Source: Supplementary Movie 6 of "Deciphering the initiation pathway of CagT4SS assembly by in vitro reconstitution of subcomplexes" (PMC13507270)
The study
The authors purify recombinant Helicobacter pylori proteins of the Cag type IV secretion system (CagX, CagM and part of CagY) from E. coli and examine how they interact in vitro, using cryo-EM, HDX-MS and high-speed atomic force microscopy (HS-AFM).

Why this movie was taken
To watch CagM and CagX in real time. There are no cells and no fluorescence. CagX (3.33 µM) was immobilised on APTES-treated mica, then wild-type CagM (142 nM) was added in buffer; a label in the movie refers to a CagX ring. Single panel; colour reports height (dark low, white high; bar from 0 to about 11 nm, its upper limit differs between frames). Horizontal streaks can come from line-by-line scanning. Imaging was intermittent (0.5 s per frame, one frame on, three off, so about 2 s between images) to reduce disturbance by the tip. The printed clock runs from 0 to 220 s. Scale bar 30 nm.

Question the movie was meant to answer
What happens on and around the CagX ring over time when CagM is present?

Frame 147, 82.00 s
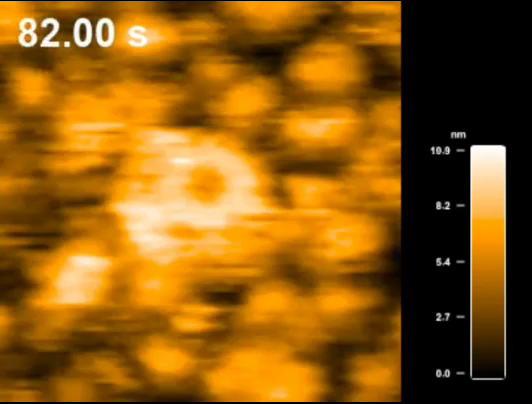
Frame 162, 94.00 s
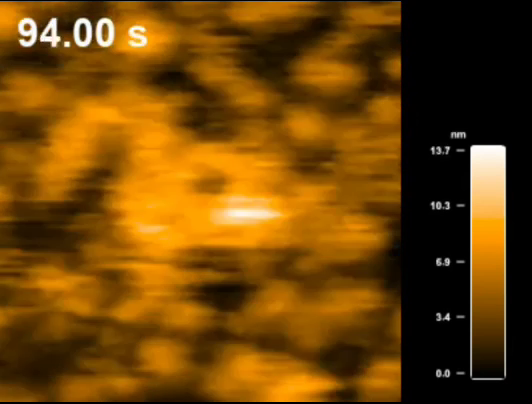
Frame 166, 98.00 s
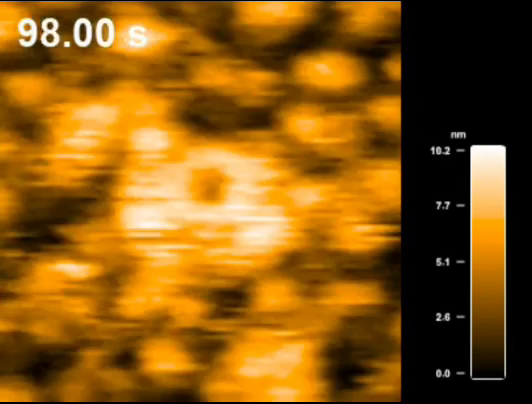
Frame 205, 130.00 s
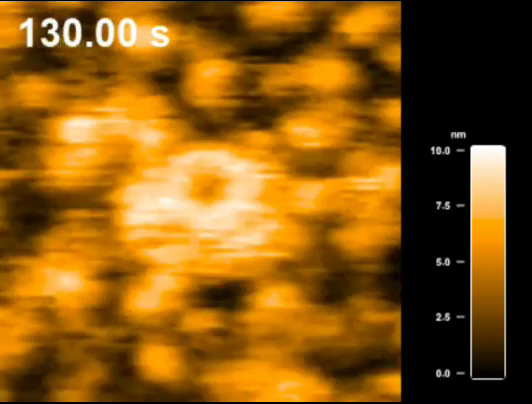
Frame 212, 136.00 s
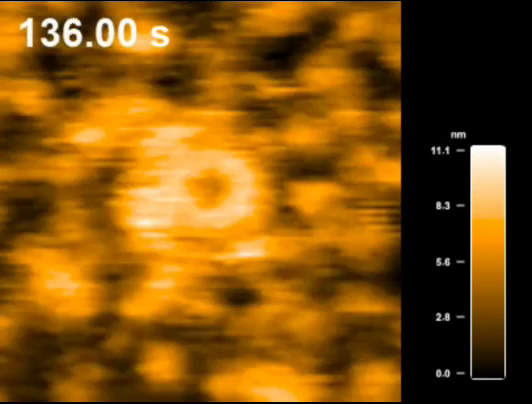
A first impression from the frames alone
Separate deposits stop at a similar distance from the CagX rim, suggesting a preferred outer radius. Frames show: the crescent at 70-82 s, the far-side mass at 98-130 s and the late near-complete collar all reach roughly 10 nm beyond the rim. From 182 to 220 s the collar stays near 45 nm wide while its contents rearrange and do not pile outward. In several scans (78-82 s, 190-198 s, 212 s) lower ground separates the rim from a taller outer band. Established: the native outer-membrane cap is about 42 nm wide (PMC11024343). Inference: CagM may have a preferred reach, spanning outward from CagX and linking sideways at its outer end, so CagX and CagM alone could set the cap's approximate width before other subunits order it. Random sticking would more readily give outward growth or ragged widths.

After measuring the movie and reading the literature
CagM collar reaches a similar, not identical, radius
Around one ring, protein patches presumed to be CagM end at roughly similar distances and the finished collar stops widening, as expected for the ~33 nm double ring the authors already describe, but most early patches fall slightly short of the finished edge.

Two tests go against the strong reading, so they come first. If CagM had one preferred reach, a partial patch should end where the finished collar ends in the same direction. In 12 of 15 early episodes around this ring it ended nearer the centre, by a median of 1.5 nm; 9 of 15 were within 2.5 nm. And if only an ordered outer ring gave that limit, CagM mutants that cannot build it should not show it. Their rings are less covered (262 of 576 and 388 of 576 sector-scans, against 658 of 684 for normal CagM), but covered parts still end at 17.5-18 nm, against about 21 nm.

What remains is a looser version of the observation. Around one CagX ring the outer edge is mostly either the bare rim, at 10-13.5 nm, or 20-26 nm, with 3.7% of measurements at 15.5-18.5 nm. From 184 to 220 s the collar stays near 23.4 nm in radius and does not grow. Its edge is not uniform: usable sectors run from 18.75 to 27.75 nm. A lower zone between rim and outer band appears in about 4 of 12 sectors. Two other rings with normal CagM, one in Movie 7 and one in Movie 12 with CagY, end at about 20-21 nm.

The probable explanation is the double ring already in the paper: CagM and CagX alone form an outer ring about 33 nm wide, and cross-linked CagM forms rings of that width by itself. The authors use 20 nm as CagM's outer radius in AFM, and Supplementary Fig. 27 plots a radial profile. Supplementary Figs 24 and 26 show preformed double rings, and that none form on bare mica.

Cause is untested. The patches carry no label, so calling them CagM follows the experiment's design. A single layer of the ~10 nm particles seen elsewhere in the field would end at about 21.6 nm, close to the 22.75 nm observed, with no ruler. No concentration series exists in these movies and tip shape was not removed. The bare ring looks about 4 nm too large in radius, so the match of 45 nm with the 42 nm native cap is unsafe; that cap also contains Cag3 and shrinks without it.

The nearest paper is the source itself. Left as new is only the sector-by-sector edge in one movie: early patches reach close to, but mostly short of, the final edge. Many rings, tip correction and several CagM concentrations would be needed to learn whether this is packing, fuller coverage or measurement.

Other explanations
1. One layer of particles on the rim, no ruler: not excluded as the explanation of the shared radius (about as good as a ruler on these movies). FOR: isolated blobs FWHM median 10.0 nm (n=141), and 11.6+10=21.6 nm against 22.75 nm observed; mutants reach 17.5-18 nm. AGAINST as a picture of the finished collar: published double ring with spokes; mutants make no intact outer ring (paper). This rival and the double ring are compatible, since the double ring is also one layer.
2. Tip broadening alone: rejected for the existence of the shelf, because bare and occupied sectors share one tip; accepted for part of the width. Not deconvolved.
3. Display scaling or drift: unlikely; printed maxima used and hole tracked.
4. Continued outward growth: not seen after 184 s (0.11 nm per 10 s). A small outward shift from partial arcs to late collar IS seen; it could be packing, fuller occupancy pulling the contour outward, or off-centre arcs.
5. CagM curvature rather than CagX sets the radius: open; cross-linked CagM alone makes ~33 nm rings.

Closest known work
Nearest: PMC13507270 (source, opened): same proteins, ring, ~33 nm outer ring and 20 nm AFM outer radius; one layer with spokes. Left as new: only a sector-by-sector edge measurement in one movie, which shows early patches close to, but mostly short of, the late edge.
PMC11024343 (opened, passages): native cap ~42 nm; no organised cap without CagT or CagM; a 19 nm ring remains; smaller cap without Cag3. Complexes from bacteria; argues against CagX and CagM alone giving the native width.
PMC7511236 (opened, passages): Cag3 and CagM placed in the cap; peripheral density missing without Cag3. Static.
PMC6620104, PMC6520456: found by search, not opened.

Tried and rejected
My first claim, that partial arcs already have the final radius, was tested in pairs and failed in its strict form (12 of 15 short). My first statement that mutants lack the edge was narrowed: a 13.0 nm mean for DEK, 16.75 nm when re-tracked, and occupied sectors at 17.5 nm; NTD-EK 15.5 nm then 18.0 nm. Occupancy selection disfavours edges below about 15 nm in all movies, and the thresholds in a check are relative for other movies but absolute for Movie 6, so radii are only roughly comparable. Decoys are a loose null. Single-layer null not rejected. Thresholds 6.5-7.5 nm all two-peaked. Azimuthal means hide the trough. Movie 5 not measured.

